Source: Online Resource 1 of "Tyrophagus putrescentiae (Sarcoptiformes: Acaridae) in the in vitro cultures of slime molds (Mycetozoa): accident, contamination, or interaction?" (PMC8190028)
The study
The authors grow slime molds (Fuligo septica, Physarum polycephalum, Didymium sp.) in dishes on moist filter paper with oat flour or flakes, at 19–21 °C in the dark. Mites, probably brought in with the unsterilised oats, appeared in old cultures. The authors identify the mite and document how it behaves with different stages of the slime mold life cycle.

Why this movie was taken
It covers the live plasmodium, the main vegetative stage, a large mass of cytoplasm that can migrate. A title card reads "Tyrophagus putrescentiae on live plasmodium of Fuligo septica". It was filmed with a Nikon D7000 camera on an operating microscope and edited afterwards. There is no stain or fluorescent marker; colours are natural. The yellow material is the plasmodium; the small pale animals with legs are mites (adults at most about 500–750 µm long). Single view; frame interval, playback speed and scale bar are not given.

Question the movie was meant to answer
What do the mites do around a live Fuligo septica plasmodium, and where are they relative to it?

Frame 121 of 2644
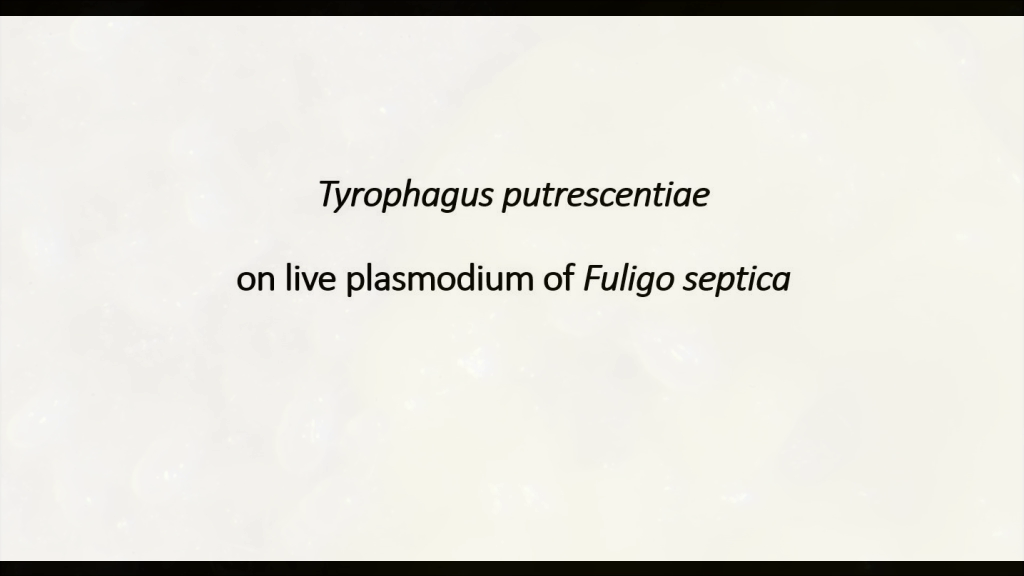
The system pairs a giant single cell with a small arthropod. The plasmodium of Fuligo septica is a naked, multinucleate mass of cytoplasm with no cell wall, covered only by membrane and a slime layer. In plasmodial slime molds generally, actomyosin contractions in the gel-like outer cytoplasm drive the fluid interior back and forth through veins, which spreads nutrients and pushes the leading edge forward as the cell engulfs microbes and food particles. Tyrophagus putrescentiae is a mould mite that walks over moist substrates and uses pincer-like chelicerae to take fungi, stored food and organic debris; here it probably arrived with the oats. To such a mite, the plasmodium could be food, a sticky hazard, or simply a surface carrying edible slime, microbes and oat remains. The movie tests this by showing whether mites walk on the living cell, gather at its margin or keep away, and whether the plasmodium reacts.

Its present state can barely be read, because the title card covers the scene. Faint rounded, glinting bodies, probably mites, show through beside and perhaps over a broad area that is probably the plasmodium. This hints that the two are already close together, but contact, feeding and cytoplasmic streaming cannot yet be judged.

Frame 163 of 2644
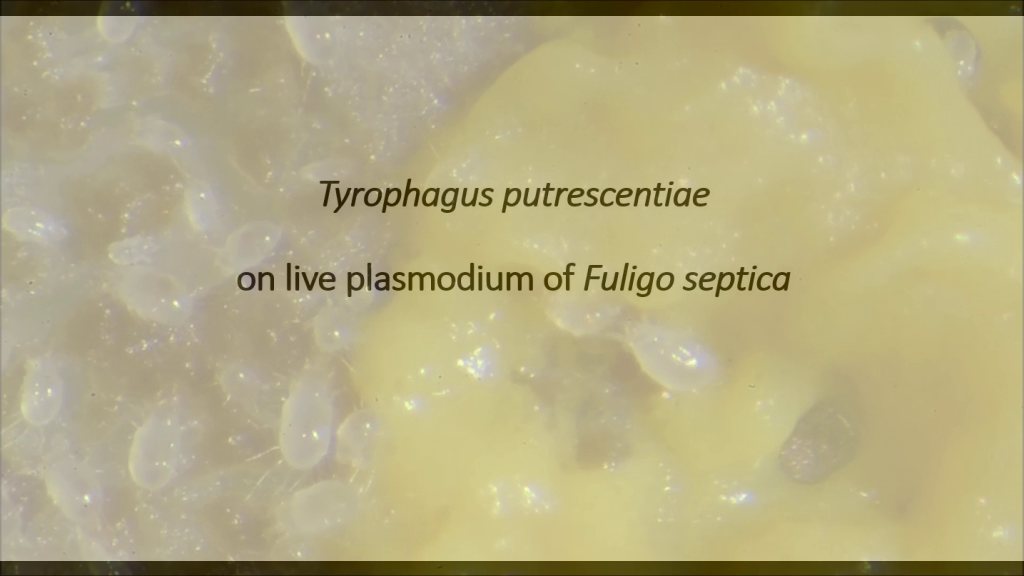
The mites live right up against the living plasmodium, and a few are on it. As the title fades, about a dozen or more pale, long-bristled mites crowd the moist substrate beside the plasmodium, several at its very margin, while two sit on the plasmodium at the rim of a greyish patch. This confirms the earlier guess that the rounded bodies were mites. The patch could be a gap exposing substrate or food debris held in the cytoplasm; nothing shows that mites made it.

The mites are active: on the substrate one swings its body round and neighbours shift slightly, as expected of animals probing for food. The pair on the plasmodium hardly moves, so they may be grazing slime, microbes or debris, but their mouthparts cannot be resolved.

The plasmodium keeps a smooth, rounded, glossy margin, with no visible retraction or engulfment. Its thick, opaque lobes would hide internal streaming, so a still outline does not mean still cytoplasm.

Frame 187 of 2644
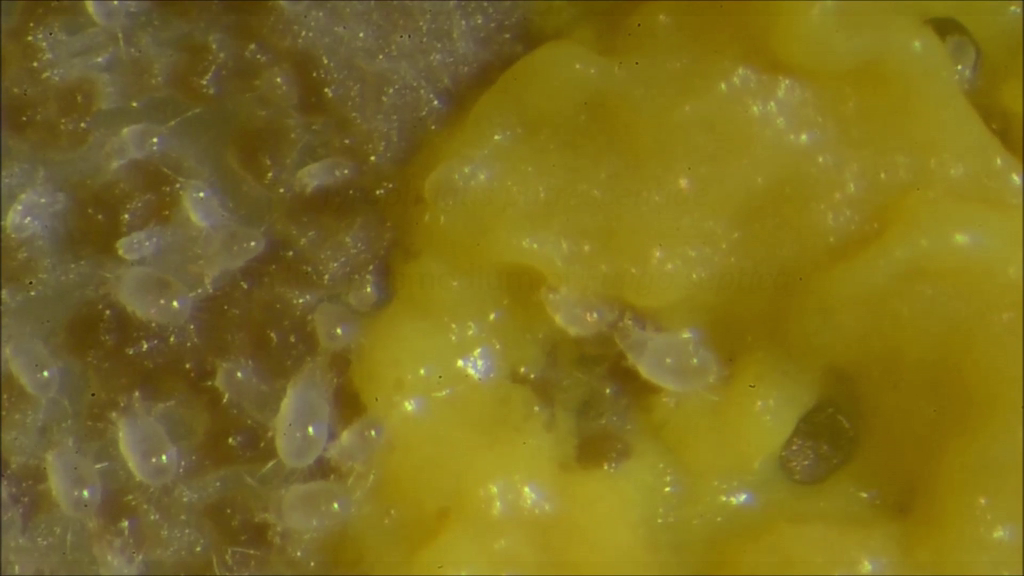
The mites keep turning and probing on the substrate while the plasmodium holds its form, so over this short interval the movement belongs to the animals. Beside the plasmodium, one mite pivots until its body slants the opposite way, and others reorient or shift by less than a body length. This looks like local searching, and perhaps feeding on the greyish, translucent film beneath them, which could be plasmodial slime or microbial growth. Small mites sit among larger ones, so juveniles are probably present and the population may be breeding here.

The pair on the plasmodium stays at the patch, front ends close together, the larger one turning only slightly. The patch's floor now shows a brown tone like the bare substrate, which favours a gap over embedded debris. A third mite sits at another dark gap farther along the plasmodium, so these mites may be using openings rather than crossing the sticky lobes. The plasmodium's margin neither advances nor withdraws, and no bite or wound is visible.

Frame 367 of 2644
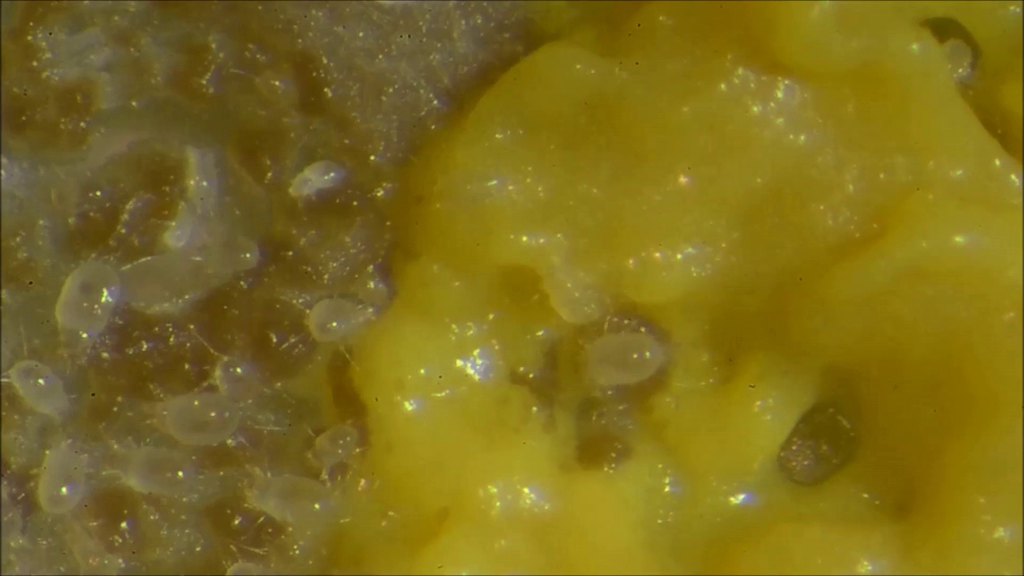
The mites now seem to be using the spaces in and under the surface, not just its top. On the plasmodium, the larger mite of the pair gradually leaves the rim and settles inside the patch, ringed by dark floor. This strengthens the reading of a real opening in the cytoplasm, though the mite's own body had hidden part of it, so the gap need not have widened. Its smaller partner stays at the rim.

On the substrate, one mite fades from view within a brown pit, probably climbing down beneath the film. Another moves away from where it lay, and the translucent material there remains as a continuous strand, so this is a lasting layer, perhaps slime or microbial growth. A large mite near the plasmodium's margin turns and walks away roughly a body length, so its stay there was brief.

The plasmodium still shows no visible retraction or engulfment, and feeding on it remains unproven.

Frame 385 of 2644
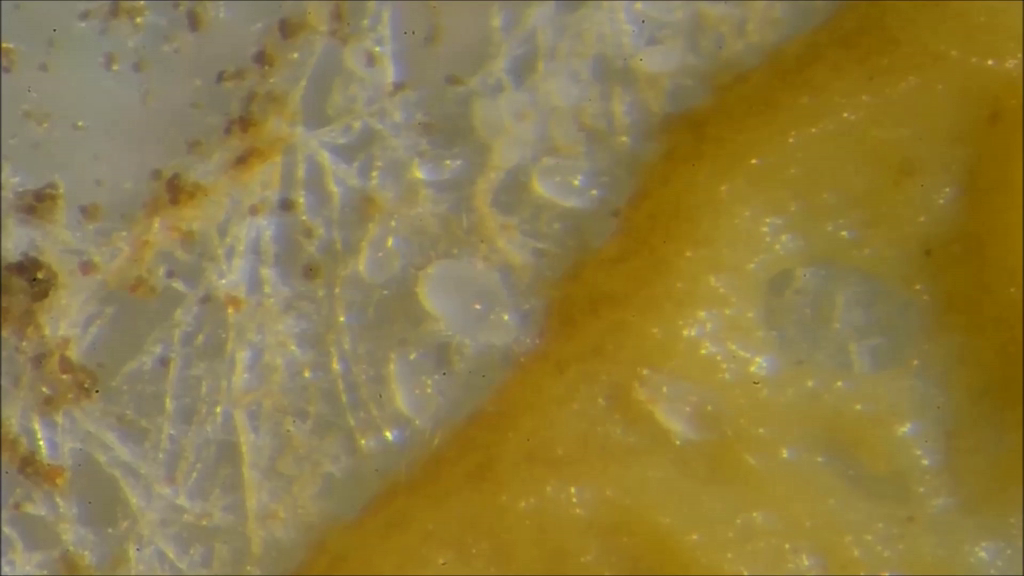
The film cuts by dissolve to another stretch of plasmodium, or another plasmodium, so the differences are not a response by the first site. Here too the mites gather just outside the living cell: several pale, rounded bodies lie in the moist strip along its margin, and one elongate, bristly body, probably a mite, rests on its surface. Finding the same arrangement twice would fit a margin that attracts or shelters them, but in the study's control cultures without slime moulds mites also crowd along edges, so the plasmodium need not be the cause.

The plasmodium ends in a smooth, dense, darker rim, where cytoplasm is probably thicker, and encloses a greyish area that may be a thin spot or a gap. Beside it, branching strands converge in fans, with rusty granules farther out. Plasmodia commonly leave slime and collapsed vein tubes as they migrate, so these strands are probably an abandoned network, although paper fibres or fungal threads could contribute. Such residues, and any microbes on them, could feed mites without any attack on the live cell. No feeding is visible yet.

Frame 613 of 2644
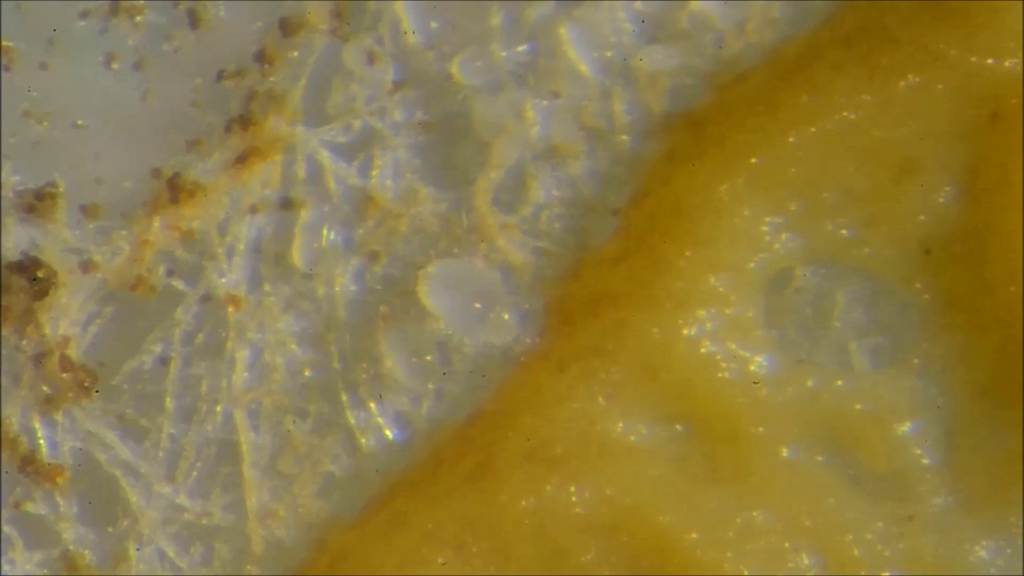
A mite crosses the living plasmodium and leaves it unharmed, so the naked cytoplasm and its slime are not an absolute trap. The elongate body on the plasmodium proves to be a mite: it walks to the dense rim, steps over it and joins the others on the moist substrate. The surface it vacated is glossy and continuous, with no visible wound, and the rim neither recoils nor engulfs it. A mite this light probably rides on the slime and gel-like outer cytoplasm without breaking them.

Beside the plasmodium, one mite turns and walks along the margin, while others move among the strands, probably searching for food. The largest, swollen mite instead stays put with one end against the rim. It may be feeding on slime or cytoplasm, or simply resting, perhaps as an egg-laden female; its mouthparts are not resolved. The greyish area inside the plasmodium keeps its outline, so nothing visible is enlarging or sealing it.

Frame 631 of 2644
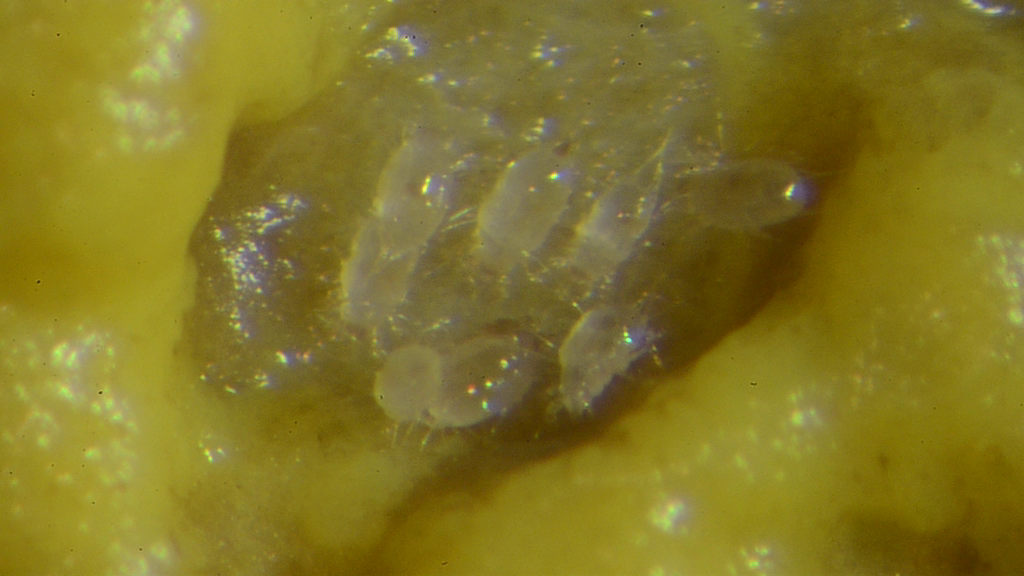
The film dissolves to a third site, so the change of scene is not a response by the plasmodium. Here about seven or eight mites rest inside a space enclosed on most sides by thick lobes of the living cell. This supports the earlier reading that mites use openings in the plasmodium. Its steep, shadowed walls drop to a brownish floor covered by a glistening film, probably slime over substrate, though a very thin sheet of cytoplasm cannot be excluded. Plasmodia commonly leave such gaps as advancing lobes branch and fuse, so the mites need not have eaten this one out.

The mites lie close together, several side by side, and one reaches the foot of the plasmodial wall. Soft-bodied mites lose water easily, so a damp hollow may shelter them as well as offer slime and microbes. Two pairs touch or overlap, which could be crowding or mating. The lobes look smooth and intact, with no visible wound or engulfment, and feeding remains unresolved.

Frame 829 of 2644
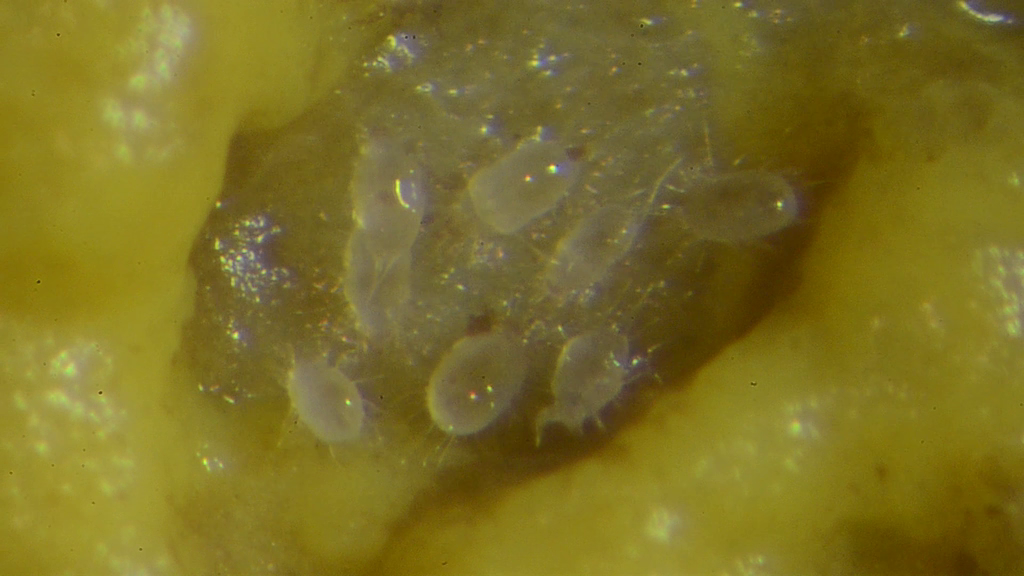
The mites in the hollow mostly hold their places and work at the floor, while the plasmodium around them keeps its shape. The lower pair comes apart: the smaller mite now lies near the foot of the plasmodial wall, and the larger one has swung round. A brief dissolve joins two takes of the same hollow at that moment, with both sets of postures overlapping, so the separation falls in unseen footage and cannot be timed. The other overlapping pair is together in both takes and shifts as a unit, which favours mating. Acarid mites commonly stay coupled rear to rear, but the join is not resolved here.

The large mite and one beside the pair each have a brownish spot at one end, probably the mouthparts. Both swing their bodies while that end stays nearly in place, directed at the floor's film rather than the wall. This suggests grazing on slime or microbes, though no material is seen being taken. The lobes show no visible wound, closure or engulfment.

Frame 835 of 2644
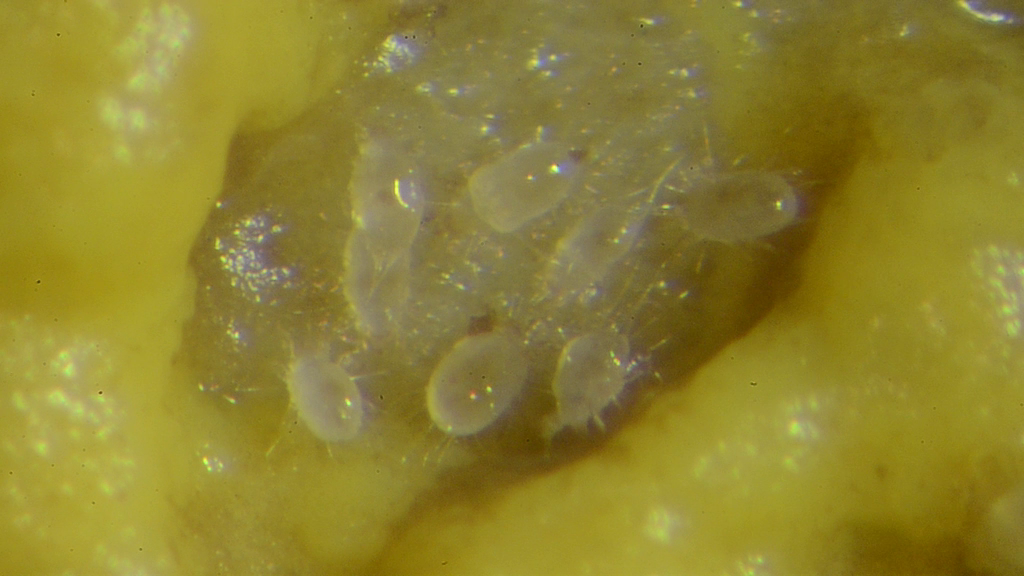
The mites and the plasmodium essentially hold their state over these few frames, with only small limb and body adjustments among the animals. The mite near the lower wall changes the posture of the leg it had stretched toward the wall and rocks slightly, and the smallest mite shifts by a fraction of its body. The overlapping pair stays joined, and the large mite keeps its brownish, probably mouthpart, end at the same point on the floor's film. That persistence fits slow grazing or probing at one spot, but the interval is too short to add real support for feeding or mating.

The lobes keep their outline around the hollow, with no visible wound, retraction or closure. Their sudden paling is shared by the floor and the mites, so it is a change of lighting or exposure and not cytoplasm flowing or pigment changing.

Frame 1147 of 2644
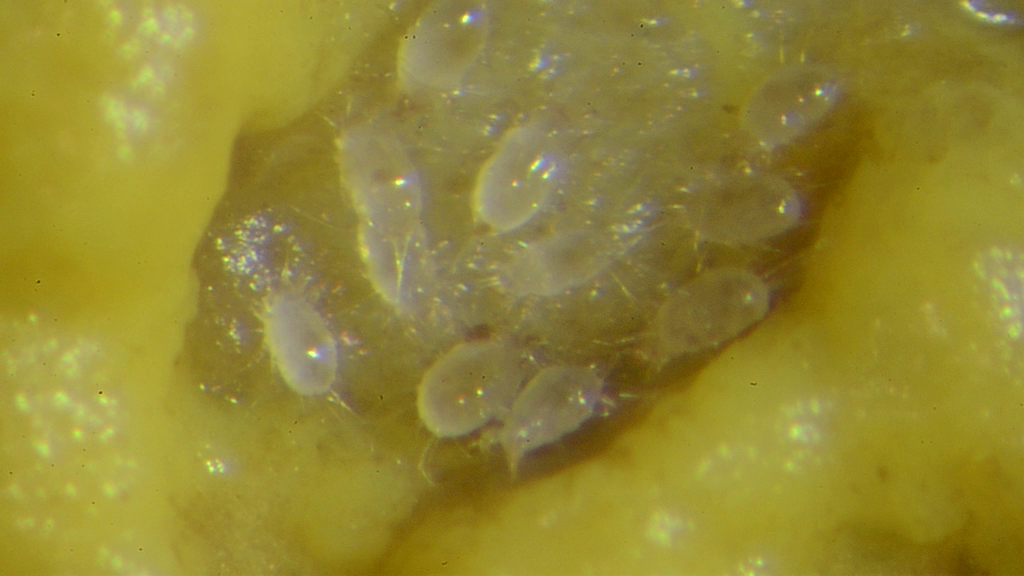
Mites keep arriving in the hollow across the living plasmodium, raising the count from about eight to eleven. One newcomer walks over the lobe and down the wall, then settles at its foot beside a resident; another comes over a different part of the rim, and a third appears at the far end and stays. Travelling over the lobes but stopping inside suggests that the hollow offers moisture, food or company. Related astigmatid mites use aggregation pheromones (house dust mites, PMC4592581), but that role here is a guess.

The large mite keeps its probable mouthparts at the same spot, which still fits grazing. The mite beside the pair, however, swings that end widely across the floor, so it is searching more than the earlier note implied. The pair stays joined, strengthening the case for mating.

The crossed lobe shows no track, wound or recoil, and the hollow neither closes nor widens.

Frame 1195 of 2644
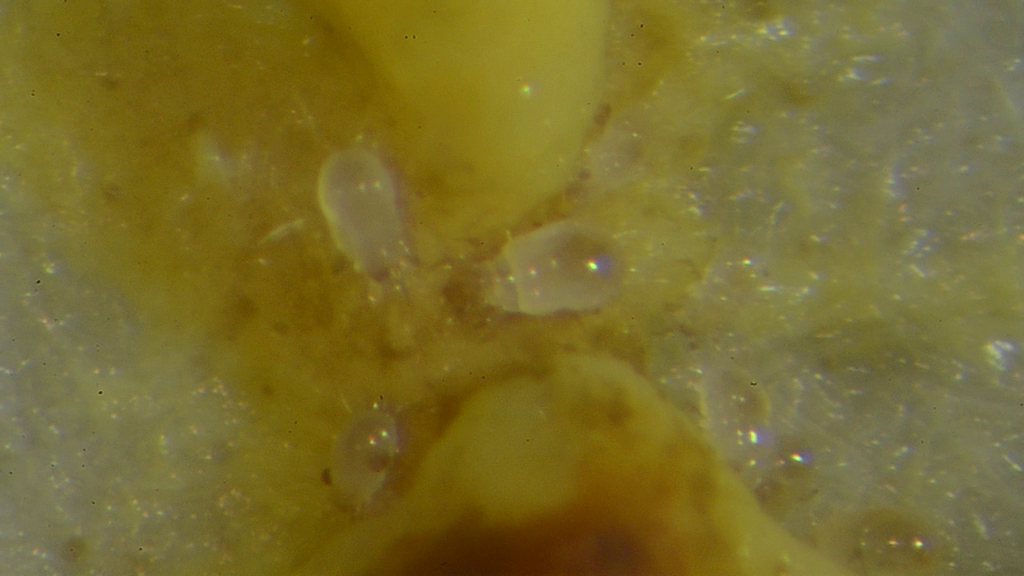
The mites at two further sites again keep to the edge of the living plasmodium; the film changes place twice, so these differences are not responses to mites. At the first, several mites rest on the moist film outside a smooth, thick lobe. The nearest points its brownish, probably mouthpart, end at the margin and shifts only slightly, while the margin neither recoils nor advances.

At the second, the large mites sit between two lobes, and two of them direct their front ends at the same brown, granular deposit rather than at either lobe. This fits feeding on residue, perhaps dried slime, waste or dead cytoplasm with microbes, and supports the earlier idea that mites can feed here without attacking the living cell. No intake is visible, and movement cannot yet be judged.

The lower lobe encloses a reddish-brown area, which could be ageing cytoplasm, food debris or a shadowed hollow. Nothing shows that the mites caused it.

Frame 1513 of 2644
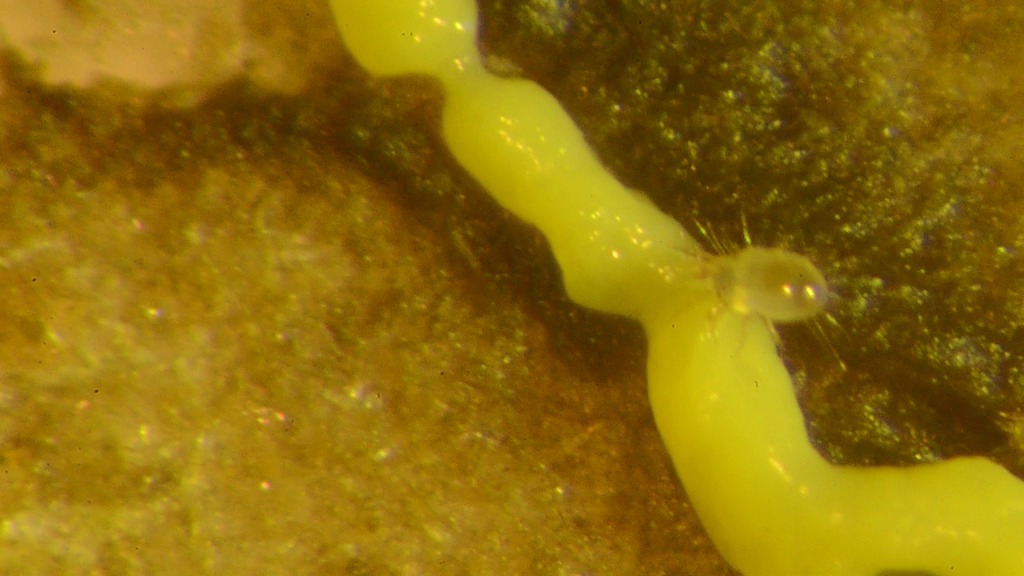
A mite approaches the live plasmodium itself and climbs partly onto it, the clearest direct approach so far. Before this, at the brown deposit, the two large mites kept their front ends on the same spot, which strengthens the feeding reading there, and another mite appeared beside the upper lobe.

The film then cuts to a thick plasmodial vein with a mite on either side. One walks away from the cell for about two body lengths and leaves view, its long rear bristles trailing behind it. The other closes the gap, reaches the flank on its own side, and climbs to a narrowed neck. It settles with front body and legs on the cell and its rear overhanging. It may be tasting or grazing slime or cytoplasm, or pausing during a crossing; the mouthparts are unresolved.

The vein neither recoils nor engulfs the climber, and no wound or leak shows. The nearest neck already existed before the mite touched it, so the mite did not cause it. Plasmodia of the related Physarum pulse with periods of about 0.6 to 2.4 minutes (PMC6478327), so unchanged necks over so short a view cannot separate a standing constriction from a slow contraction.

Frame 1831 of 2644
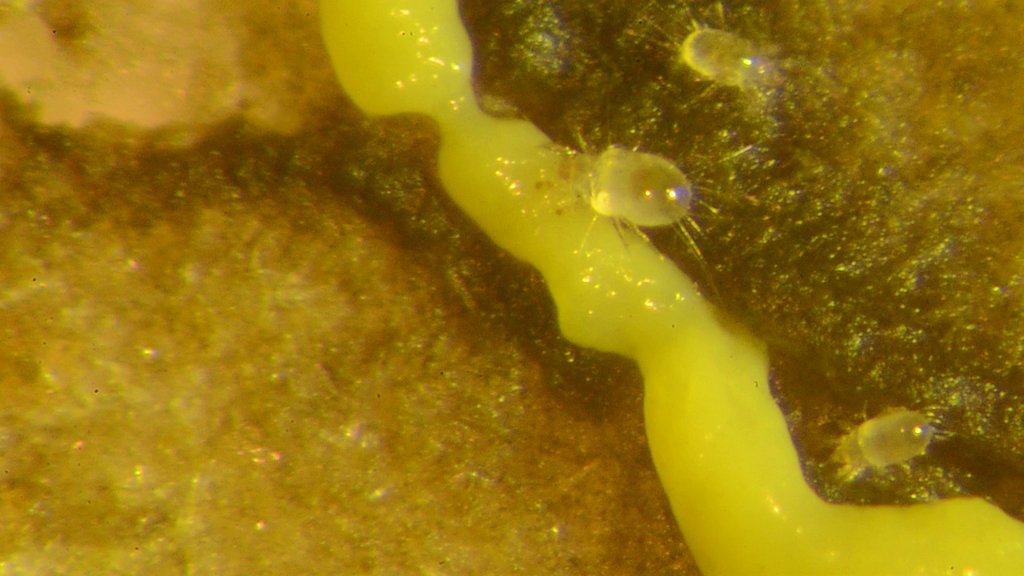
The mite works along the live vein, and two more mites come up to the cell. The first keeps its front end at the neck for most of the interval while its rear swings round, then walks fairly quickly along the same flank and climbs onto the next swelling, again front first. Returning to the cell favours repeated tasting or grazing of slime, surface microbes or cytoplasm over simple transit, though no intake is resolved.

A smaller mite, perhaps a juvenile, walks up to the bend in the vein and turns its front toward the cell. Another comes within a body length of the next neck on the same side, then draws back without climbing; a pale mite seen farther out soon after may be the same animal. Both may be drawn by plasmodial odours, moisture or other mites, but nearness does not lead every mite onto the cell.

The vacated flank shows a small, blurred corner that was there before the mite arrived, so it is part of the vein's shape or its slime, not damage by the mite. No leak is visible, and the constrictions persist without clear pulsing or recoil.

